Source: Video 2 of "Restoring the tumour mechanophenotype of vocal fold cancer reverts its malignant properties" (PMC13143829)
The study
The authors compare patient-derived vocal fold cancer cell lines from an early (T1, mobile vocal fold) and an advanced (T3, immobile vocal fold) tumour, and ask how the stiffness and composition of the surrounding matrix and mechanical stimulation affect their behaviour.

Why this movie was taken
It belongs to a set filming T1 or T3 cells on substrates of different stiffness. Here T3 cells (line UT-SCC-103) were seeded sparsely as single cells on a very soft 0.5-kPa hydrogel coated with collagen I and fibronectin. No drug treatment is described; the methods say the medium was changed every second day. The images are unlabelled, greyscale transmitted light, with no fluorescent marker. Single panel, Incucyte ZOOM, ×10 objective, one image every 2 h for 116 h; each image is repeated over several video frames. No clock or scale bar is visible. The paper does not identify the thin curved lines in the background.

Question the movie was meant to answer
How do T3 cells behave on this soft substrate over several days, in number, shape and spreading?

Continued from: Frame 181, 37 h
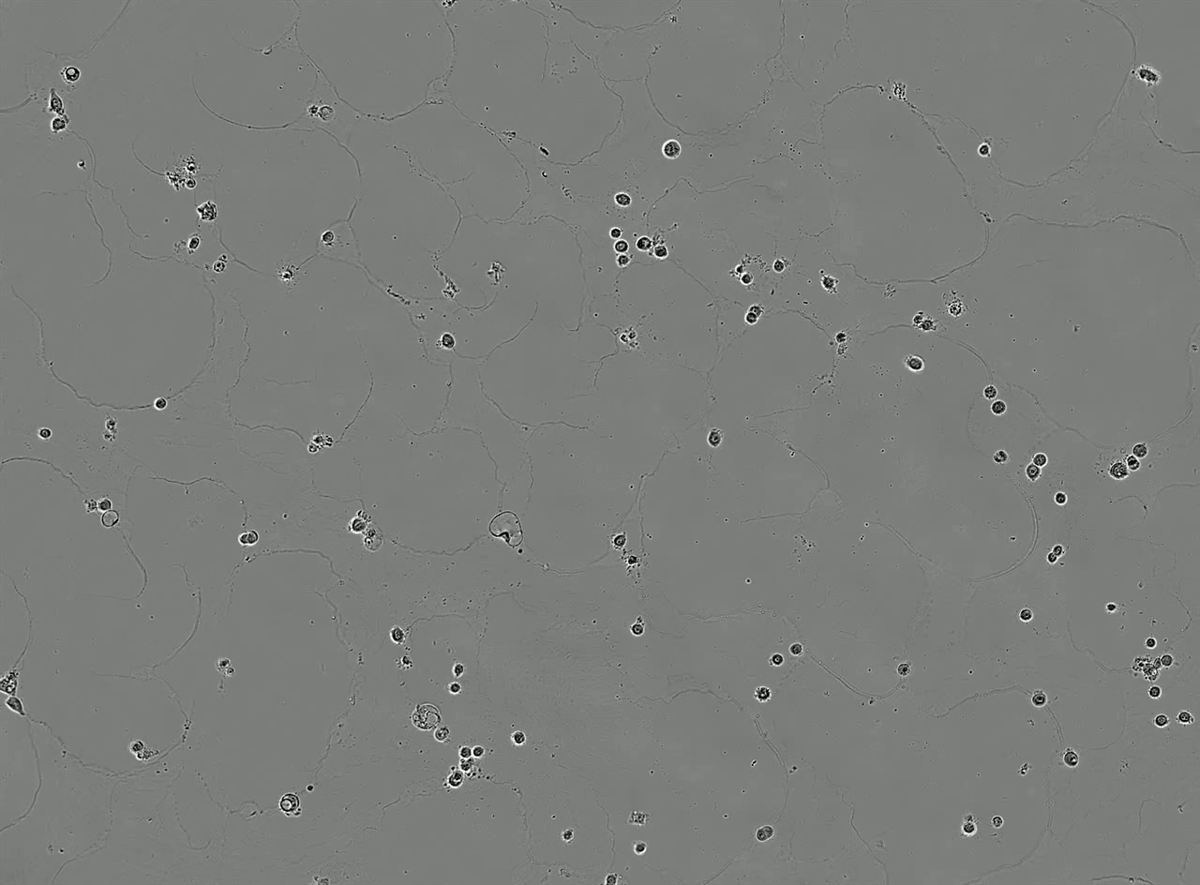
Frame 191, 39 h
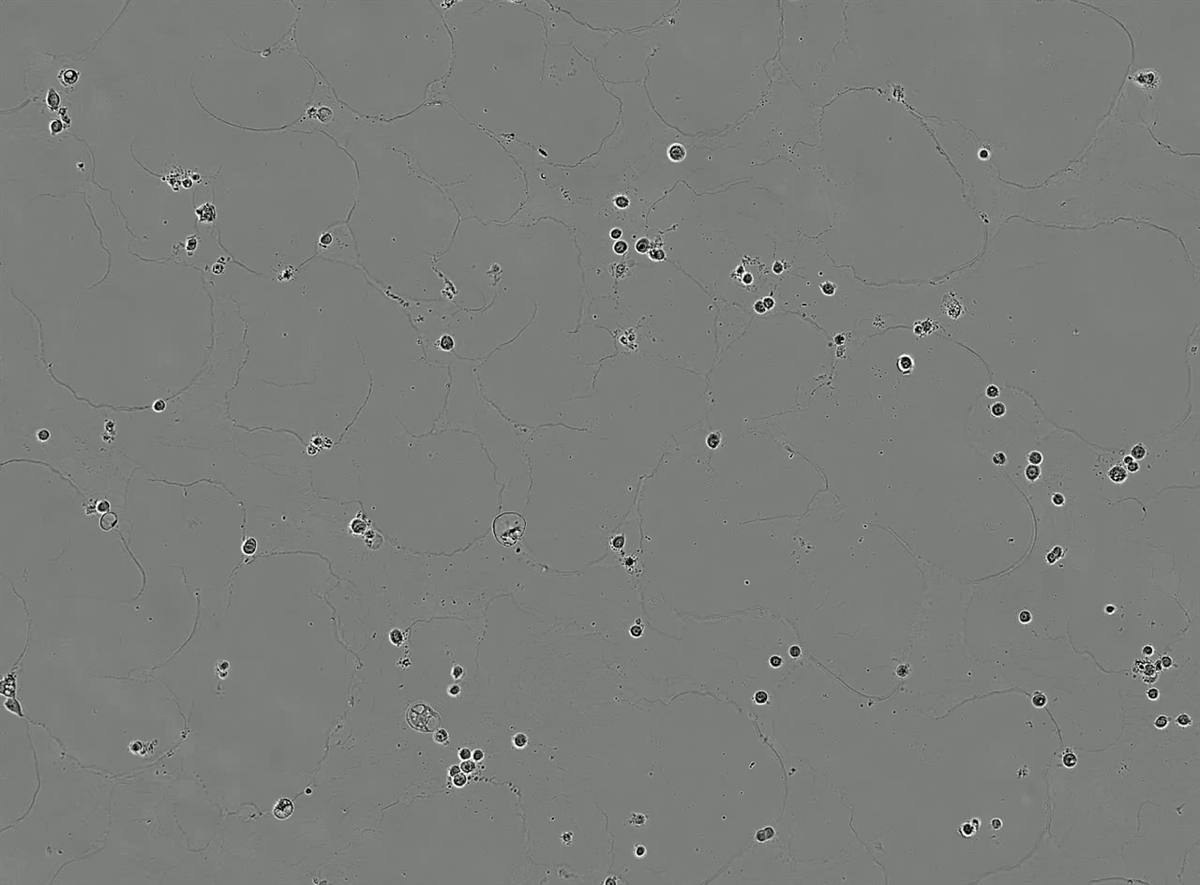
Blebbing here can be reversible, while vacuolated T3 cells stay swollen without settling into a stable shape and other cells die. A spiky, blebbing cell has become smooth, probably as its cortex reattached to the membrane. The thin-walled sphere has unfolded into a fuller but lopsided outline, its remnant now inside and its area little changed since 37 h. The dent was therefore not a collapse, though the sphere has not recovered its taut round form. The large vacuolated cell has traded its one big chamber for many smaller compartments, which weakens the idea of one-way compartment fusion.

Turnover continues. The middle cell beside a large granular neighbour is now two smaller cells, a possible division. In the tight cluster below centre, the lower pair that looked like one body at 35–37 h is two cells again, which favours overlap over engulfment there. Against any gain, the end cell of a column of three has burst into granules while its neighbours stay intact, and at least one other cell has broken up. One touching pair has become a single body, again by cohesion, engulfment or loss. Spreading remains rare.

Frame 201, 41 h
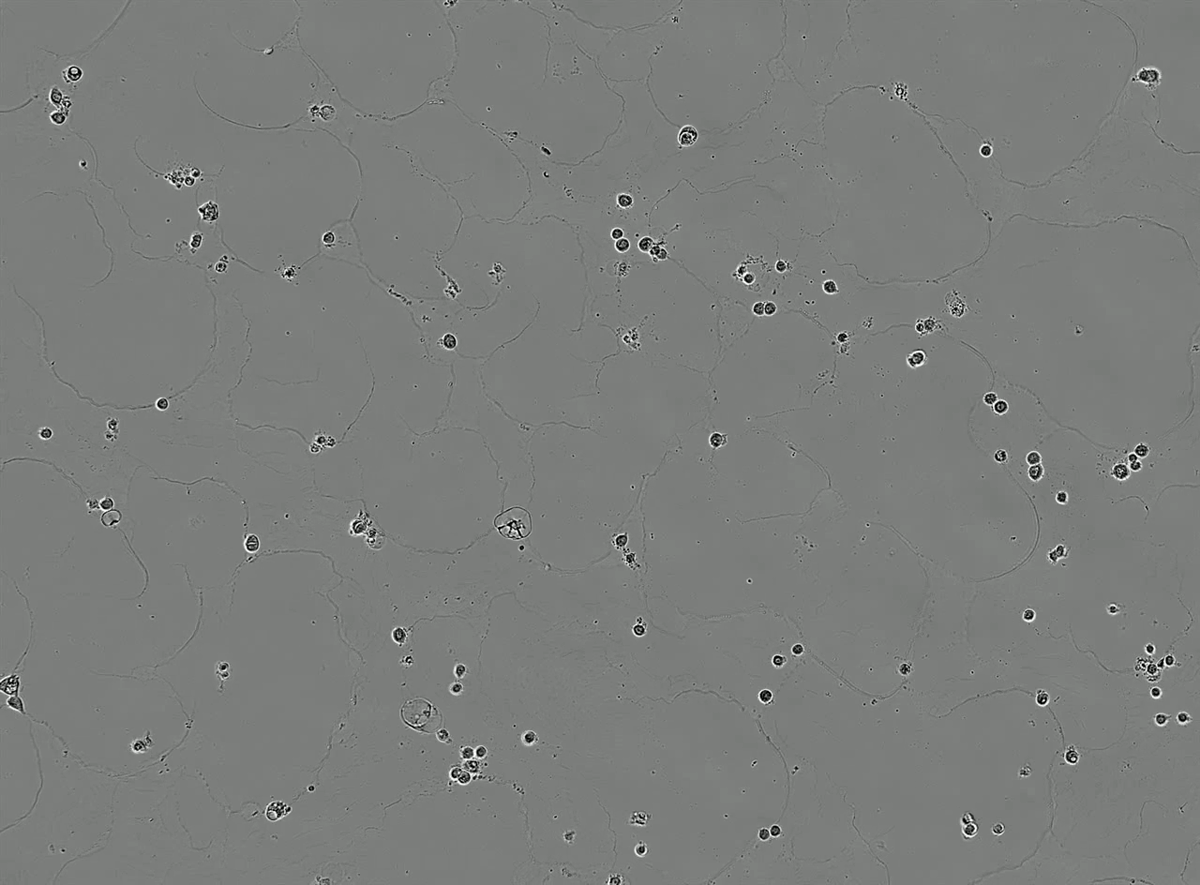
Vacuolated T3 cells are failing again, so the compartment-filled state of the largest one at 39 h was no lasting recovery. By 41 h it has lost most of its inner compartments and its outline is pale and uneven, probably because internal membranes have ruptured. Another vacuolated oval cell has shrunk to a dark, knobbly body. In contrast, a third has a larger chamber and has shifted along the gel, so these cells are not failing in step. The thin-walled sphere is wider than at any earlier time, about twice its area at 20 h, but its outline is irregular and its remnant more spread out, as if it were flattening over a failing cortex.

Blebbing has begun in a smooth, compact cell and increased in a two-lobed one. Either could still recover or go on to fragment.

Contacts keep changing: one two-lobed body is now two small round cells, a late division or a cohesive pair letting go, while two nearby round cells have come into contact. Most others stay round, still with little sign of spreading.

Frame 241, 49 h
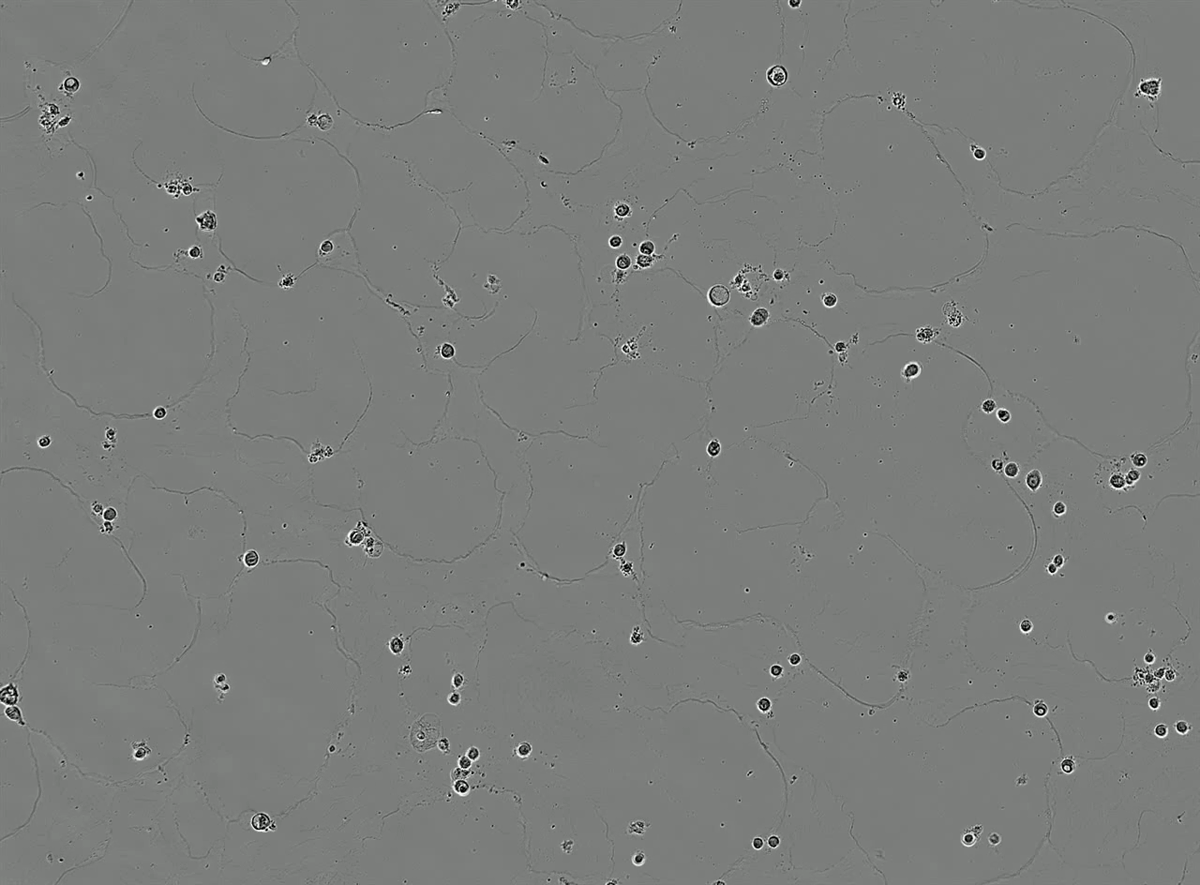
Fluid-filled T3 cells are now failing outright or losing their place, while smaller cells swap partners. The large vacuolated cell fades to a pale oval by 43 h and has crumpled around a small core by 45 h, remaining a faint ghost at 49 h, consistent with membrane rupture. The thin-walled sphere contracts, then leaves its site by 47 h; a similar sphere appears near another group, possibly the same body afloat. Another vacuolated cell stays put until 45 h, then moves well away while becoming rounder, more like detachment and drift than crawling.

The knobbly two-lobed body on the arc smooths into two small round cells by 45 h. These two cells have been there since 22 h, so the blebbing passed without division or death. In the pair on the crease, one cell appears as two small bodies at 47 h and as one again at 49 h, so it may have divided with the daughters stacking, or only lobed briefly. One touching pair merges, separates and overlaps again, favouring stacking over engulfment there. Another pair parts by 47 h: one cell joins a new neighbour, and the other becomes lemon-shaped, showing modest traction.

An upper cluster breaks into granules, so turnover persists without clear growth.

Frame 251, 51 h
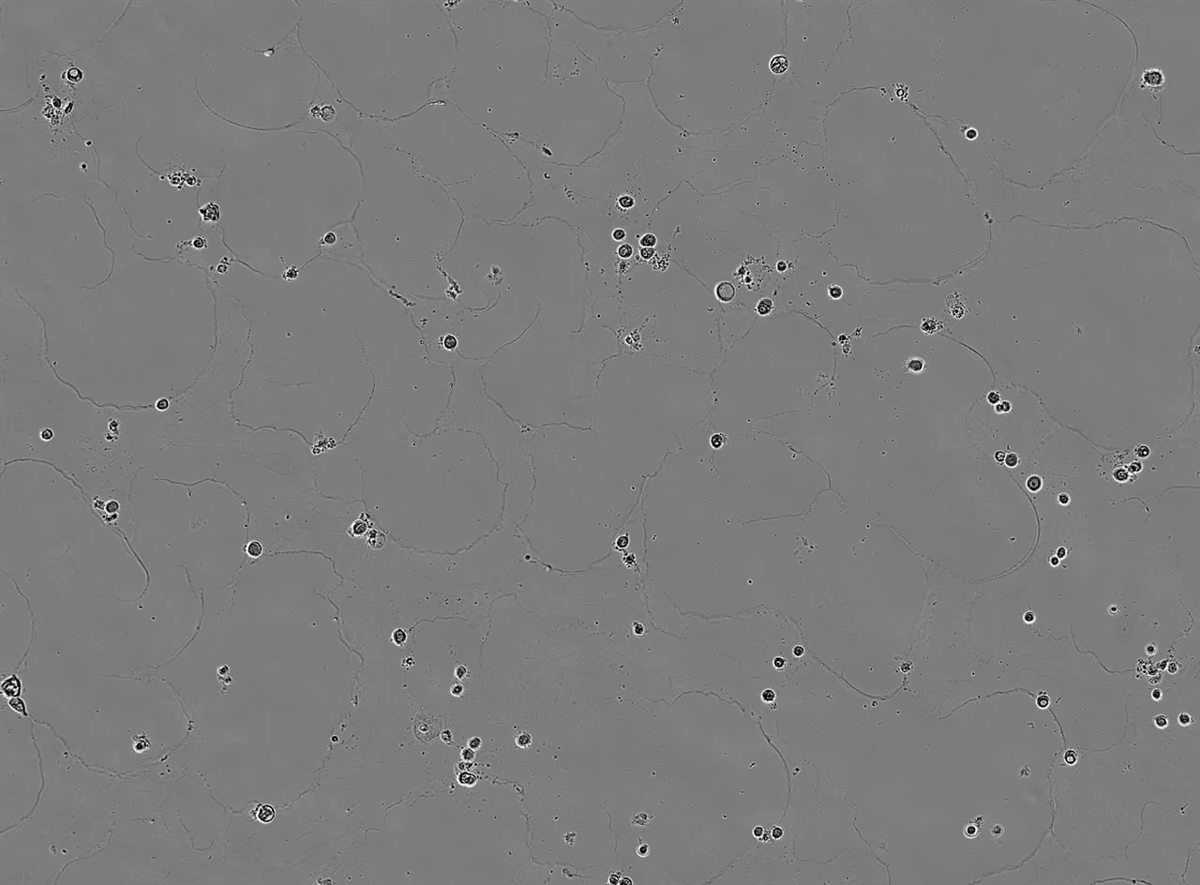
T3 cells keep changing between paired and single bodies while letting go of what little shape they had gained. In the pair on the crease at the right, one round cell is again two smaller touching cells beside its unchanged neighbour, as at 47 h. Recurrence makes a division with loosely stacked daughters plausible, though not certain. The lemon-shaped cell nearby has rounded up, as has the angular cell near the upper right edge. Their adhesions probably slipped, because the yielding gel offers little resistance to contraction, although rounding before mitosis is possible.

Loss continues: a round cell beside older granules has shrunk into a small, knobbly remnant, probably dying. The large vacuolated cell near the top now shows several compartments where one chamber dominated, again showing that these compartments can be remodelled in both directions. The thin-walled sphere in the central group stays taut. The two cells near it, distinct from 31 h to 41 h and then overlapping on and off, are now one round body, by stacking, fusion or engulfment. Most other cells hold their place, round.

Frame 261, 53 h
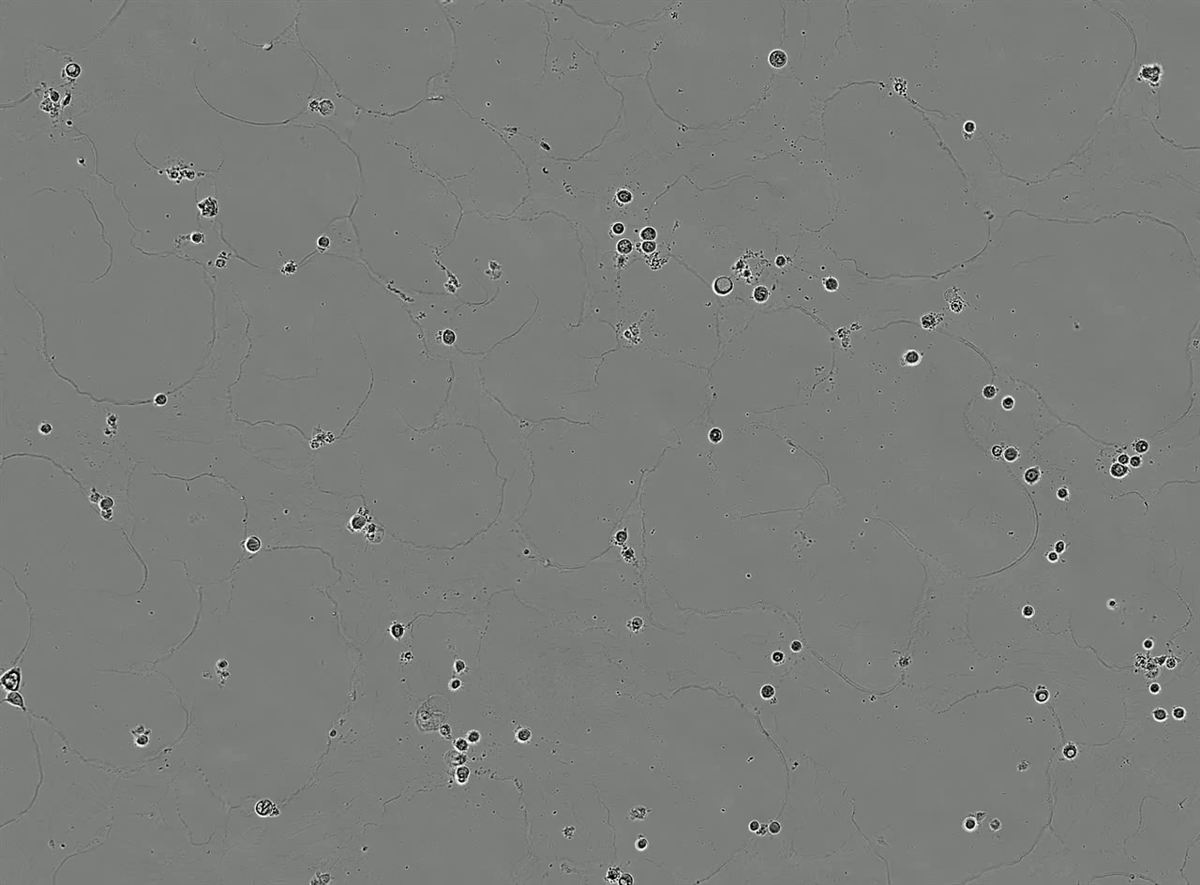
T3 cells are still exchanging paired shapes for single bodies. The two small cells on the crease at the right look like one round cell again, now apart from their neighbour; stacking, incomplete cytokinesis, re-fusion or a reversible two-lobed shape are all possible. In the cluster near the right edge, a two-lobed body has resolved into two distinct round cells, making four. That cluster already showed four at 43 h, so a tight pair loosening is more likely than a new division.

Traction is rare but can last: the lower cell of the pair at the left edge keeps a teardrop shape pointing along its crease, as it has since about 28 h, so it is probably well anchored there. The knobbly cell near the upper right has become irregular with short points. Vacuoles keep remodelling in opposite directions: the large cell near the top has lost its partitions, while one near the bottom has gained them. A round cell below centre looks granular and is possibly dying. Most others remain round and in place.

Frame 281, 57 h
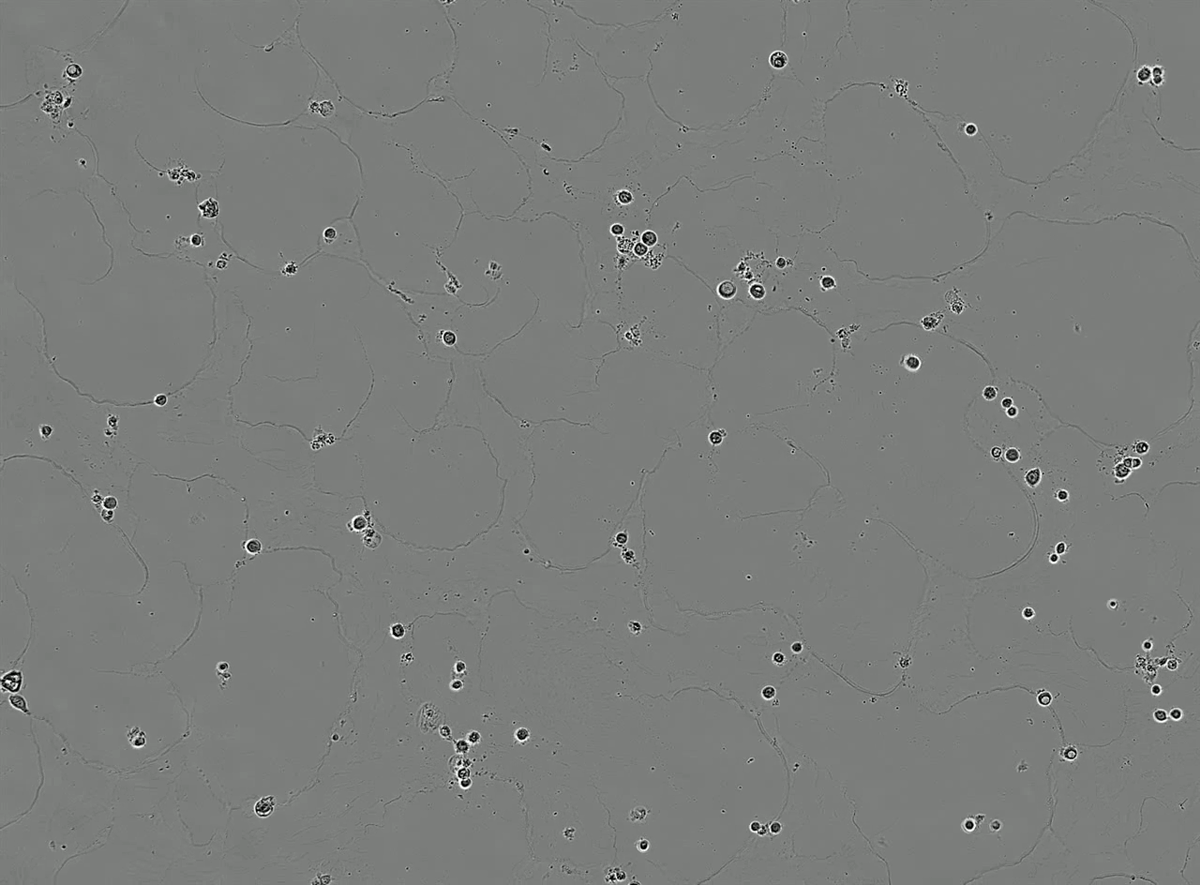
T3 cells in contact keep resolving into separate bodies while deaths continue. In the arc of cells at the right, the cell that has alternated between one and two bodies since 47 h is two smaller touching cells by 55 h and stays so at 57 h. This persistence makes division more plausible, though a separating stacked pair remains possible. The knobbly body near the upper right resolves into one round and one two-lobed cell. Three small cells were already visible there at 16 h before they packed together, so its irregular shape more likely reflected a tight clump than a new division or traction. The lowest cell of the column below centre also becomes two bodies, as it was at 39–43 h, again favouring a loosening pair.

One member of the upper central group breaks into granules between 55 and 57 h while its partners stay intact.

In the right-hand cluster the cells pack closer, so cohesion may be outcompeting their weak grip on the gel. The teardrop cell at the left edge keeps its point, an exception to the general failure to hold a shape. Most other cells stay round and in place.

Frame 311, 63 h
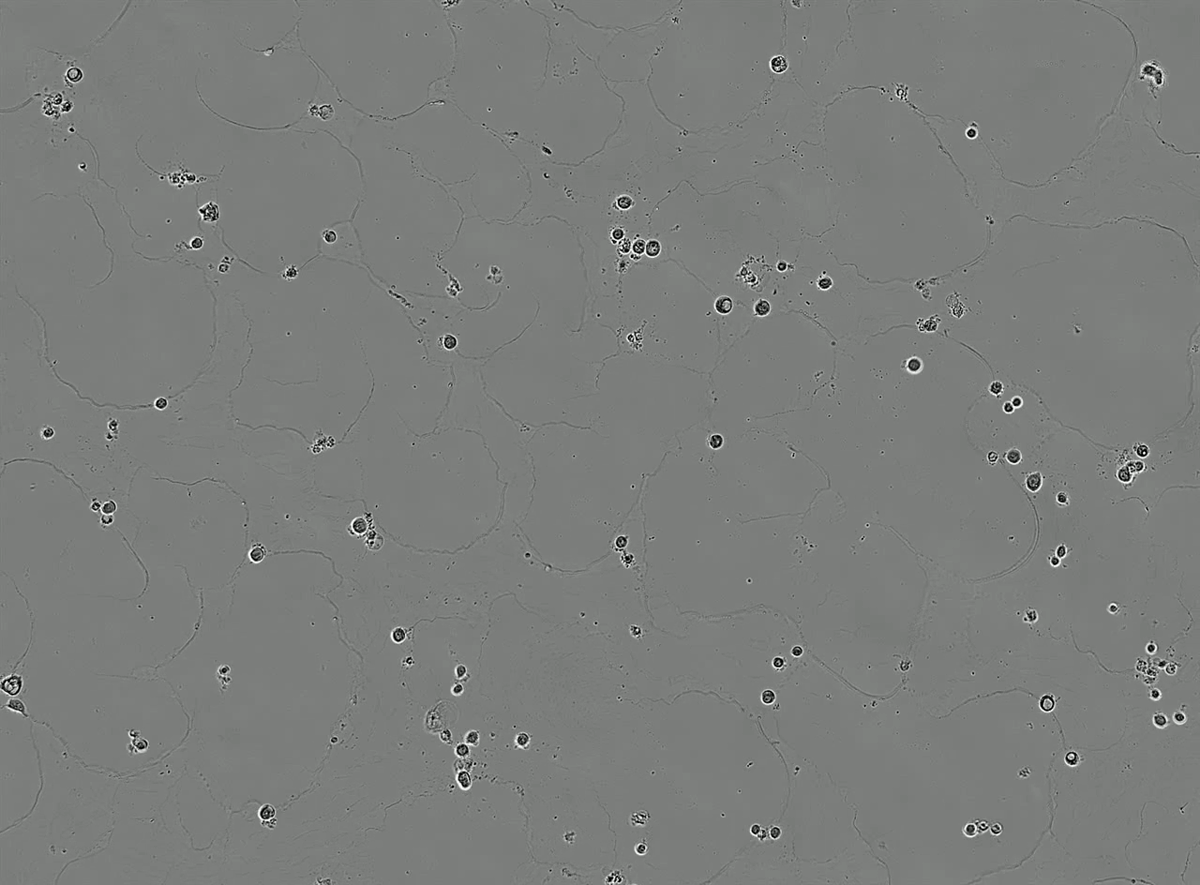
T3 losses continue, while the surviving cells stay mostly round and pull only locally. Below the arc at the right, one round cell becomes a knobbly, granular body by 59 h and has not recovered by 63 h, so this looks more like death, perhaps apoptosis, than the reversible blebbing seen earlier. The multi-chambered cell near the bottom loses its compartments and shrinks beside fresh granules, again fitting vacuole failure. Two other chambered cells go opposite ways: one on the lower-right crease enlarges its chamber, while in the thin-walled sphere of the central group the chamber shrinks to one side as darker cytoplasm fills in.

The upper-right group merges by 63 h into a bent, irregular body, perhaps from cohesion with some renewed traction, though deformation before death is possible. The small pair in the arc stays two cells while turning around each other, which supports an earlier division and suggests loose anchorage. The lowest two bodies in the column below centre, still distinct at 61 h, are a single oval by 63 h; tight overlap, fusion or engulfment would fit.

